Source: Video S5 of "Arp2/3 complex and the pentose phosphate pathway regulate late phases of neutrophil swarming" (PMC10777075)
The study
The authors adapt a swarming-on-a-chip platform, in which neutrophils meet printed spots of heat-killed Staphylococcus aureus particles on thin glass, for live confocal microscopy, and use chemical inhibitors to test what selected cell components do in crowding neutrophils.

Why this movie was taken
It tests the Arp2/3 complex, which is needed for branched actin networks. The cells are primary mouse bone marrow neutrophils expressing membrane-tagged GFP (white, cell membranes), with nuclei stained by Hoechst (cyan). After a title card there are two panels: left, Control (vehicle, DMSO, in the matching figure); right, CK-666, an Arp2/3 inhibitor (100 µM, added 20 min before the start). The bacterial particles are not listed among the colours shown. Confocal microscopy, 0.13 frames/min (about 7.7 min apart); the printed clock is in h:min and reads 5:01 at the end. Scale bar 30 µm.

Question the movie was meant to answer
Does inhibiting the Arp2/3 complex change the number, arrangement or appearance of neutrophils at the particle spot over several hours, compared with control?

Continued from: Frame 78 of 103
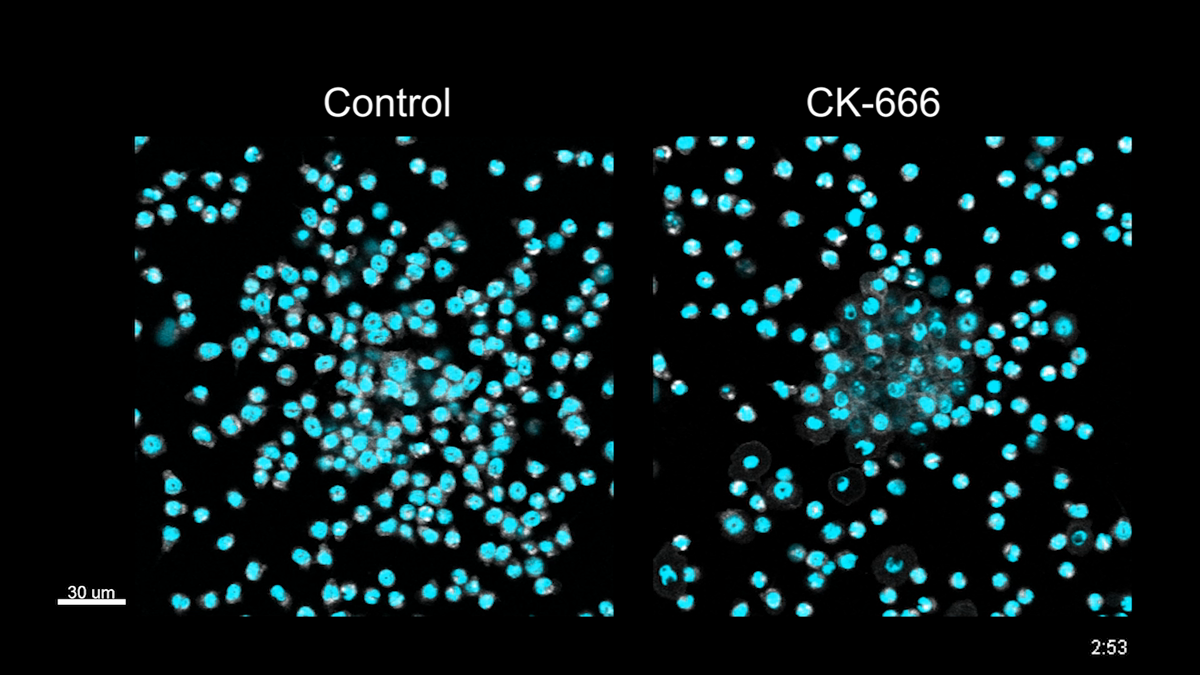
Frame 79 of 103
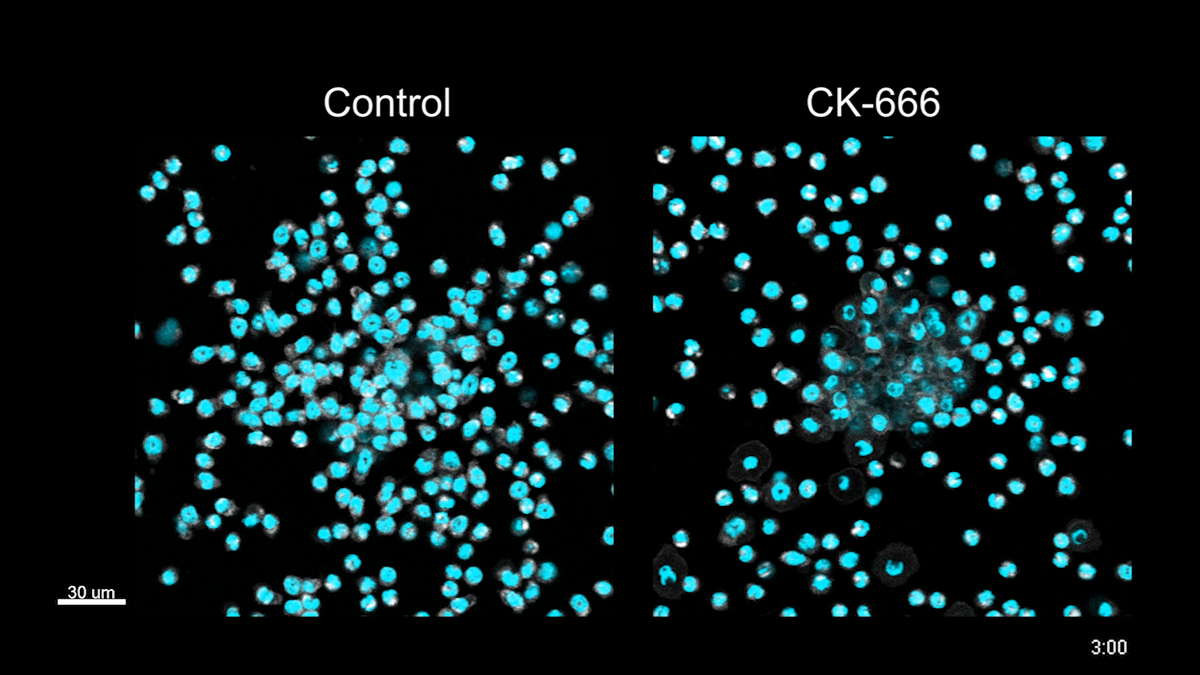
Control neutrophils extend their regrouping. By 3:00 the knot lies closer to the anchored cell and nearly joins it, and neighbours on the adjoining flank have drawn into pressed chains and clumps, while cells on the opposite side stay loose. Several cells are elongated or have membrane tails, as expected if they are crawling rather than drifting together. A renewed local attractant pulse is a plausible cause, but neighbour adhesion alone could also hold cells that meet by chance. Beside the anchored cell, a gap with only diffuse, weak Hoechst signal may be exposed target or out-of-focus nuclei. If it is target, coverage is incomplete and repeatedly lost and regained.

The CK-666 swarm again keeps its outline, membrane mesh and spread neighbours while round cells outside change position. Some interior nuclei dim again after standing out at 2:53, so brightness there is a poor guide to death; the lack of visible exchange remains the firmer difference from control.

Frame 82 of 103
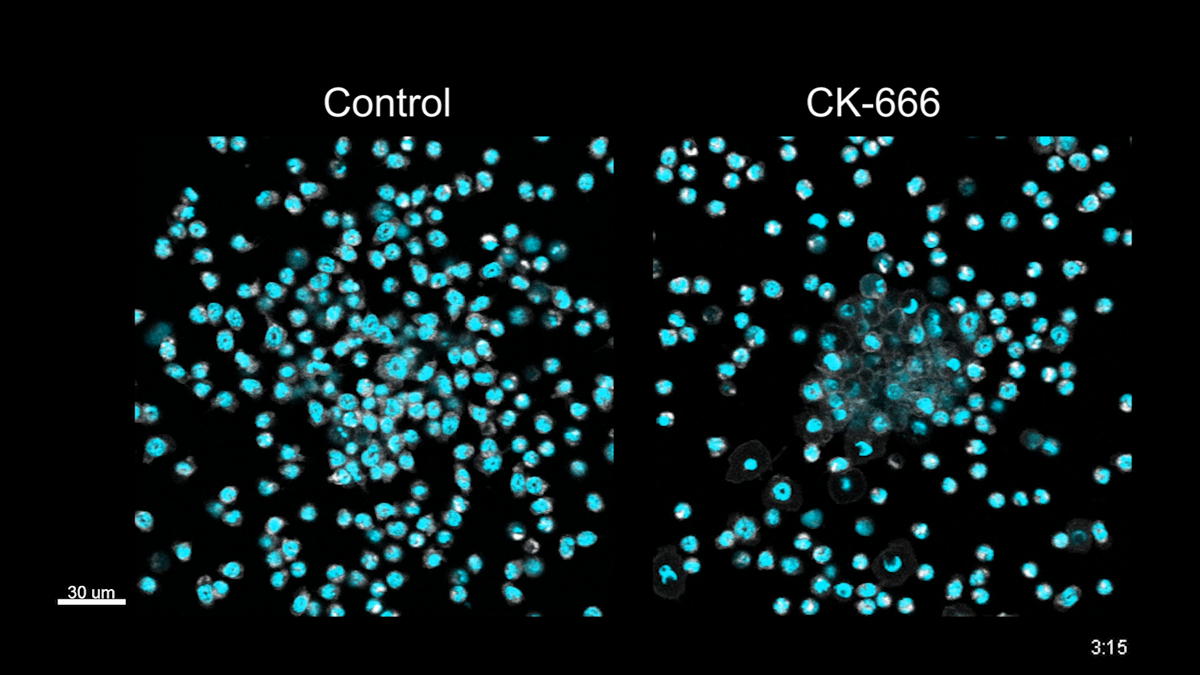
Control neutrophils come apart and regroup within two images. By 3:08 the knot has split into small groups, with several elongated cells and stretched nuclei beside it. By 3:15 some 20 to 30 cells are packed there again, close to the anchored cell. The new knot surrounds a pale, rounded cell with a thin membrane outline and, at 3:15, small Hoechst fragments, so that cell is probably dying. This modestly supports a dying neighbour renewing attractant, although LTB4 relay or chance contact could also gather cells, and the pale cell may simply have been caught in the crowd.

The CK-666 swarm keeps its footprint, but its cells deteriorate further. Rounded, ballooned outlines stand out at one flank, some enclosing an off-centre crescent nucleus. At that edge a cell with a discrete nucleus at 3:00 is filled with diffuse Hoechst signal by 3:08 and holds only small condensed bodies at 3:15, as expected of a dying cell whose nucleus is breaking down. Two spread neighbours are thin outlines around shrunken nuclei, whereas another keeps a granular body and large nucleus, so the change is not simply focus. Swelling or lytic death fits, perhaps because a cortex lacking branched actin resists pressure poorly, but no viability marker tests it.

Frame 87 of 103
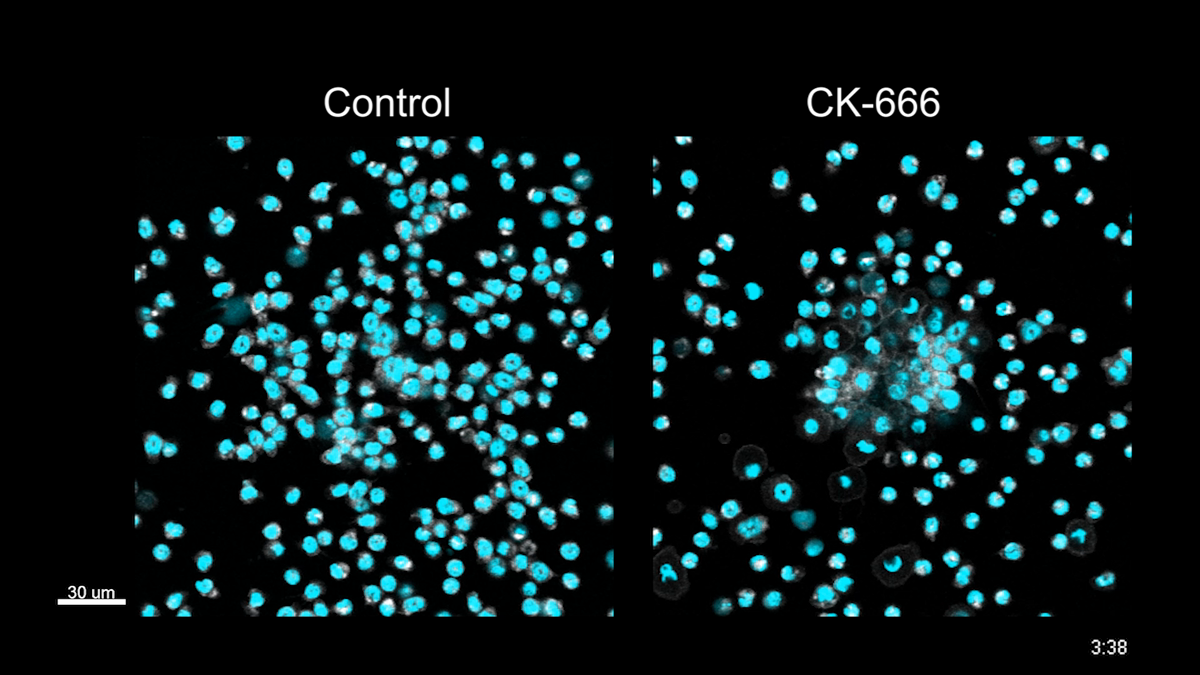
CK-666 neutrophils launch a new round of accumulation. At 3:23 the treated swarm is still a membrane mesh with mostly dim nuclei; by 3:31 a dozen or more compact cells with bright nuclei pack onto one flank, and by 3:38 a second, smaller group has formed on the opposite flank, with the middle between them still dim. This corrects my earlier reading that this swarm does not refill. Round cells outside evidently remained responsive, so a fresh attractant pulse is likely, perhaps from damaged or dying cells and amplified by LTB4. The two separate groups suggest more than one source, or arrival from different sides. Cells dropping into the focal plane could contribute, but nuclei elsewhere do not brighten to match, which favours recruitment. The older ballooned outlines and spread neighbours stay put, so newcomers seem to pile onto a static layer.

Control neutrophils continue to exchange neighbours: the packed knot of 3:23 loosens into chains and small groups by 3:38, around the same anchored cell. Branched actin may therefore matter more for rearranging and dispersing than for arrival.

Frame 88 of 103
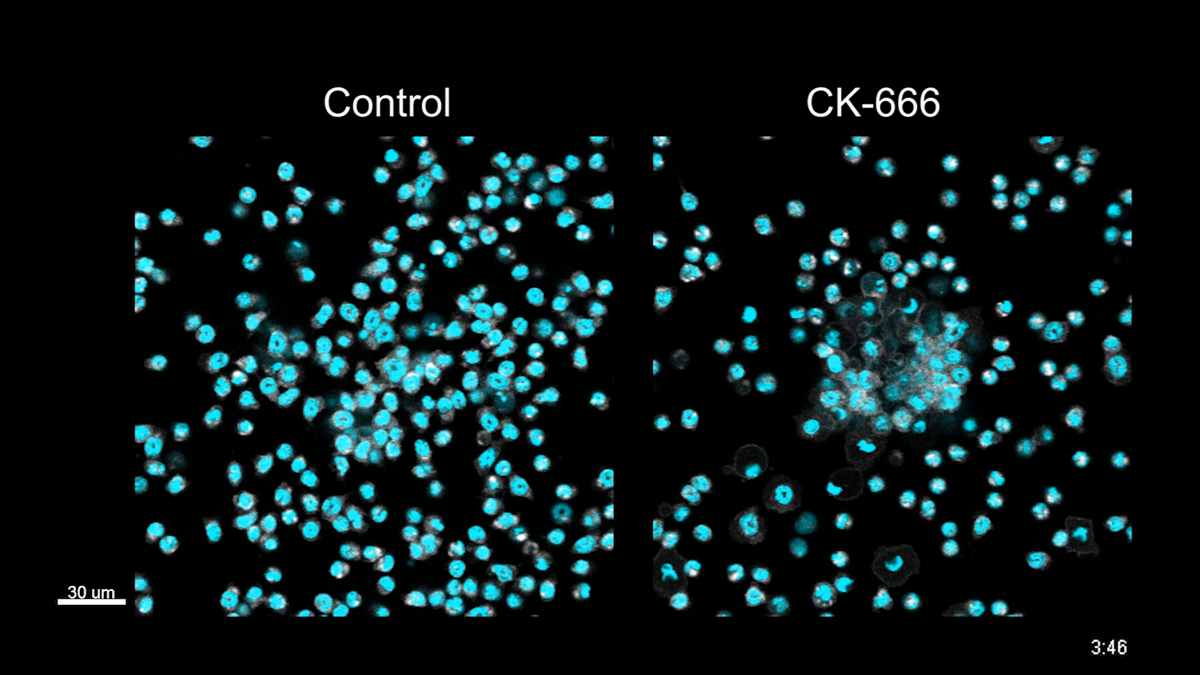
CK-666 neutrophils stop adding visibly to their second wave but do not leave it. At 3:46 the newcomers still pack the two flanks they held at 3:38, with pressed, bright membranes, while cells between them look dimmer and the ballooned outlines with crescent nuclei on the remaining side stay uncovered. Round cells outside keep changing position without enlarging the pile. The attractant pulse was therefore probably brief and local, or nearby responders have become desensitised. Newcomers that hold on after recruitment slows would fit a need for branched actin in letting go or rearranging, but one interval is too short to show that they are fixed.

Control neutrophils reshuffle again: the chain leading into the small group beside the anchored cell breaks up, and about a dozen cells form a loose ring there around a dim centre. Most others remain separate, with compact nuclei. The repeated gathering at this place suggests a persistent local cue, perhaps exposed particles or dying-cell remains, though chance contact remains possible.

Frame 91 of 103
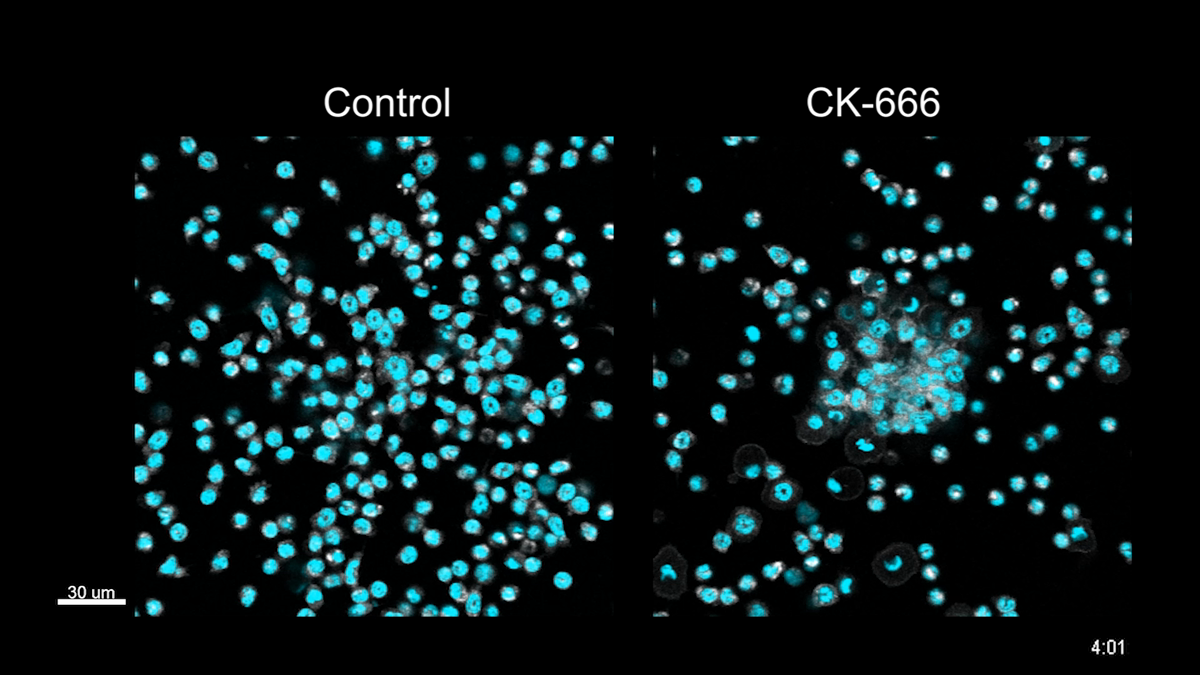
CK-666 neutrophils close the gap between the two flanks of their second wave. At 3:53 bright nuclei begin to appear across the formerly dim middle, and by 4:01 one compact patch of pressed membranes spans most of the target. My previous note, that visible addition had stopped, therefore described only a pause. Cells may have arrived from outside, or flank cells may have shifted inward; at this interval individuals cannot be followed. If they shifted, branched actin is not strictly needed for rearrangement, at least in this upper layer. The ballooned cells with crescent nuclei at one edge, and the spread neighbours, stay put, which still fits a static layer beneath or beside mobile newcomers.

Control neutrophils do the opposite: the loose ring shifts into chains at 3:53, then breaks into separate cells by 4:01, exposing the anchored cell's broad membrane apron. Nuclei remain compact, so active separation is likelier than death. The treated swarm is now the more cohesive one, perhaps through weaker release of contacts or a stronger local attractant source.

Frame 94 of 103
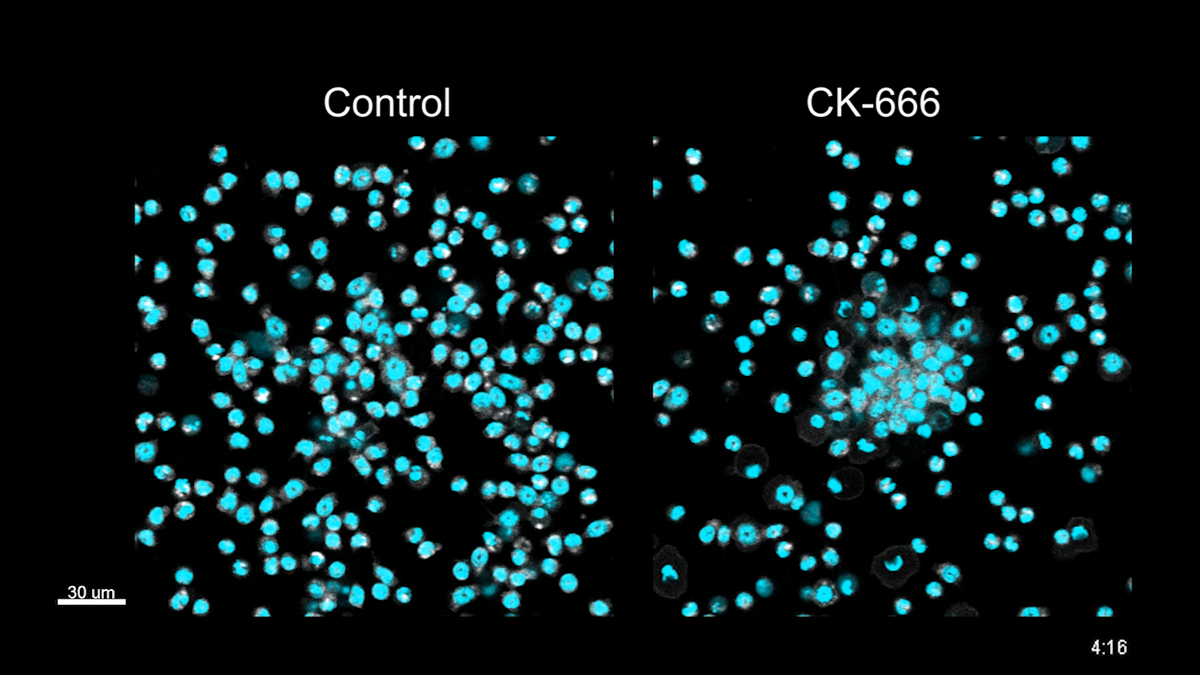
CK-666 neutrophils hold their second wave and exchange places less, while control cells keep moving apart. The treated patch keeps its footprint for 15 minutes and many of its nuclei can be matched from one image to the next, so the newcomers are beginning to settle as the first layer did. Nuclei look brighter at 4:16, but cells outside brighten too, so focus rather than tighter packing probably explains it. Crescent-nucleus cells at its edge and the spread neighbours stay in place, while round cells outside shift without enlarging it. In other work, ARPC1B-deficient neutrophils adhere normally but hardly crawl away from where they arrest (PMC8202084), which fits arrival followed by immobility here. A stronger local attractant source would look similar.

Control neutrophils form short-lived groups around the anchored cell at 4:08, then open a wide gap beside it by 4:16. One elongated cell with a long membrane tail has probably stayed within about 10 µm since 3:08, so its tail suggests a rear that is held fast rather than active crawling. Small Hoechst bodies near the anchored cell, and a few pale nuclei with condensed spots elsewhere, suggest that a minority are dying, so my earlier emphasis on uniformly compact nuclei was too strong.

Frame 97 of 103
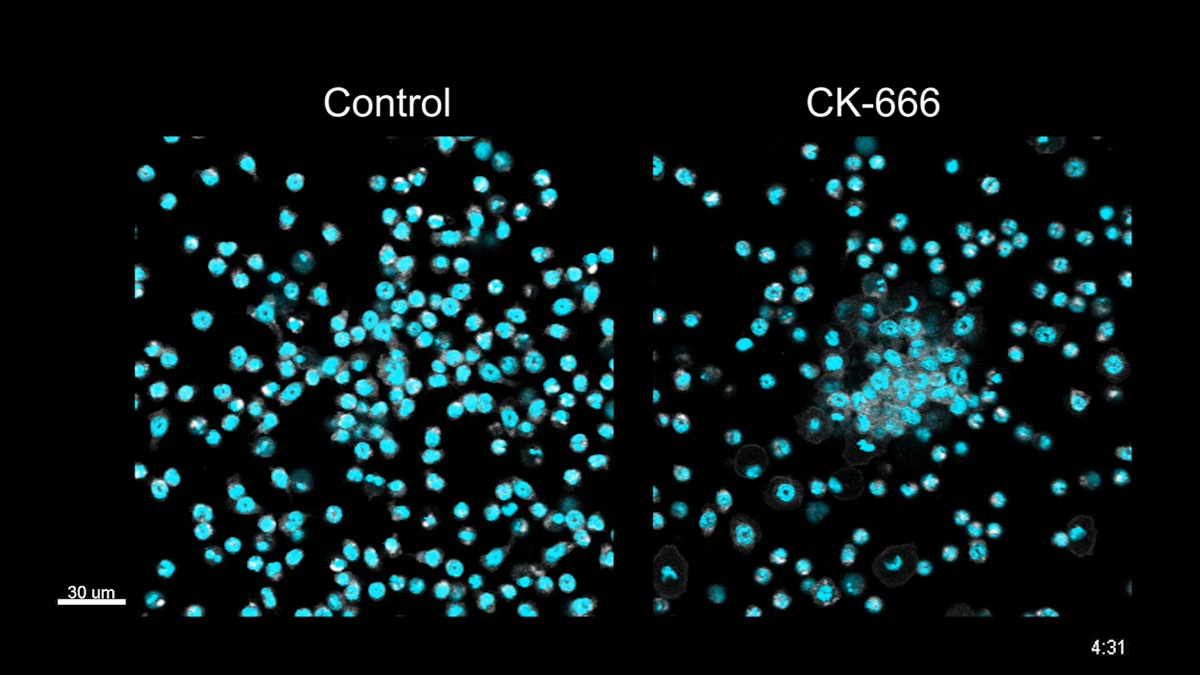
Control neutrophils stay dispersed but keep turning over near the target. At 4:23 single cells have moved into much of the gap beside the anchored cell, and by 4:31 about a dozen form a small group around the dim centre next to it. That place has gathered cells before, which favours a lasting local cue, such as exposed particles or dying-cell remains, over chance contact. A few pale cells with condensed Hoechst spots persist, probably a dying minority, and a diffuse, drawn-out Hoechst smear near the target may be DNA from a lysed cell. Tailed cells close to it need not be crawling, since such tails can belong to cells that stay in place.

CK-666 neutrophils still hold a compact swarm, and the second wave is now nearly as immobile as the older layer: most nuclei keep their positions from 4:23 to 4:31. The swarm looks hazier at 4:31, but nuclei outside dim at the same time, so a focus shift is likelier than cells leaving. Newcomers thus settled within about half an hour of filling the target, consistent with strong adhesion or jamming without branched actin, though early death is possible. The crescent-nucleus cells and spread neighbours remain fixed, while round cells outside move without enlarging the swarm.

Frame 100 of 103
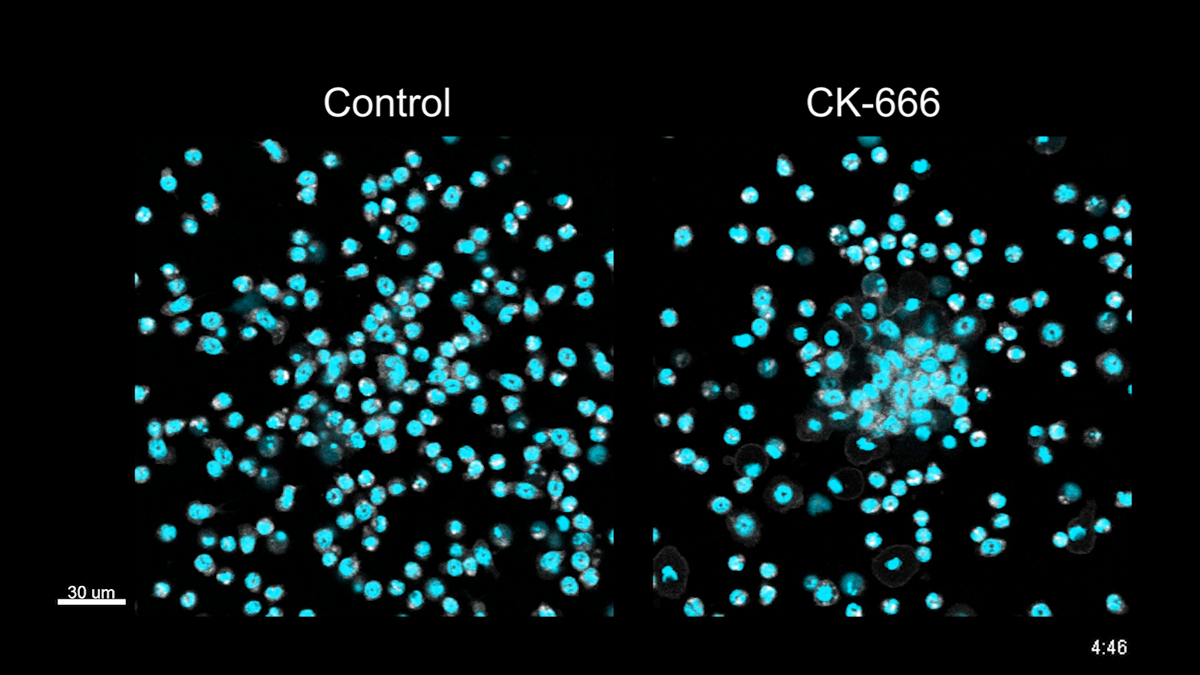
CK-666 neutrophils hold the same compact swarm rather than dispersing or adding to it. The cluster looks hazy at 4:38 and crisp at 4:46, but cells outside brighten together with it, so focus explains much of the change. Most nuclei in the swarm can be matched between the two images, with only small local shifts, so the second wave stays largely immobile on one side of the target. The opposite flank shows ballooned membrane outlines with nuclei pushed to their edges, left uncovered by newcomers. Spread neighbours stay in place. Round cells form a loose group just beyond the ballooned flank without joining, which could be weak attraction or passive drift; attractant signalling from the older layer is probably low.

Control neutrophils keep moving without rebuilding a swarm. The small group beside the anchored cell loosens around its dim centre, while cells farther out form strings at 4:38 that become open arcs by 4:46. Such quick changes of neighbours suggest brief, reversible contacts, though fluid drift could help align cells. The anchored cell remains the fixed point.

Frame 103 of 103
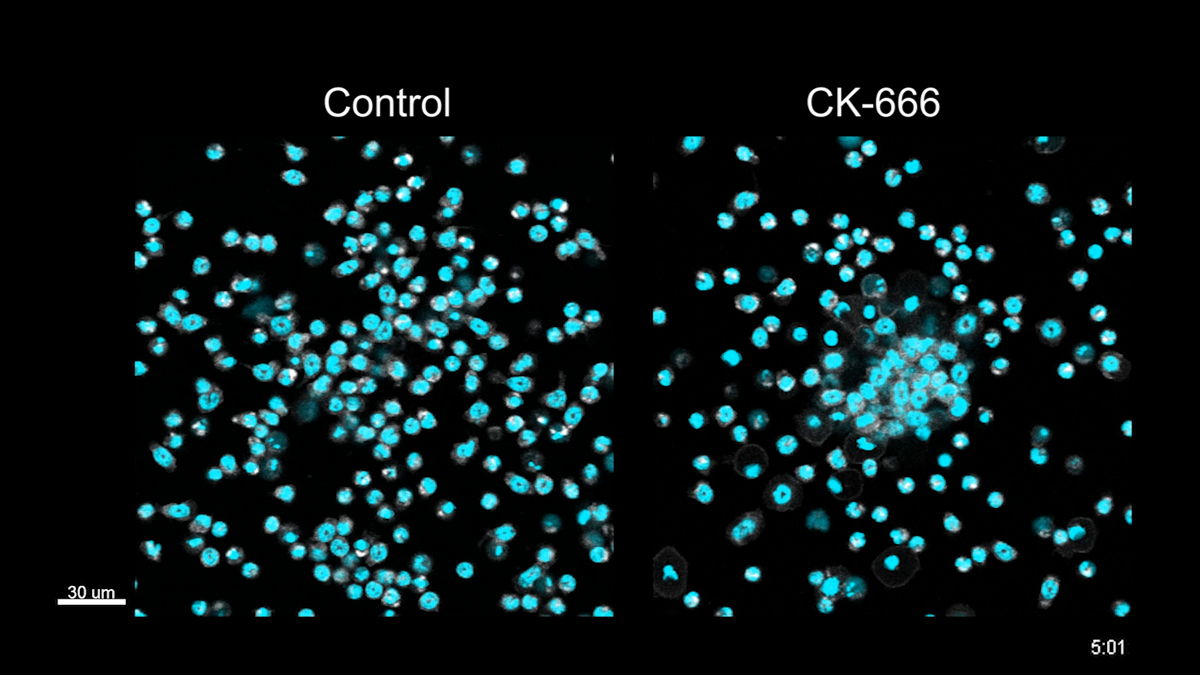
CK-666 neutrophils end with a compact swarm on the target, while control neutrophils end dispersed and still changing neighbours. The treated cluster keeps its footprint to 5:01, and most of its nuclei keep their positions. Ballooned cells remain at its flank; round cells outside shift without enlarging it. Nuclei dim across that whole field at 4:53 and recover by 5:01, which points to focus rather than damage. Two spread neighbours end as thin membrane outlines around small, displaced nuclei, so these cells have probably died or are swollen.

Control cells form a small group around the dim centre at 4:53, which is looser by 5:01, when the anchored cell is hard to tell from its neighbours. Gaps over the control target now show less of the weak Hoechst signal than its bare centre did at 0:00, so particles may have been eaten or carried off, removing the cue; blur from nearby nuclei makes this uncertain.

Arp2/3 inhibition therefore did not prevent accumulation here. It went with abnormal, ballooned cells and a more persistent cluster, probably through impaired spreading mechanics, release or rearrangement, although a target left uncleared, death, off-target effects and differences between single swarms remain unresolved.

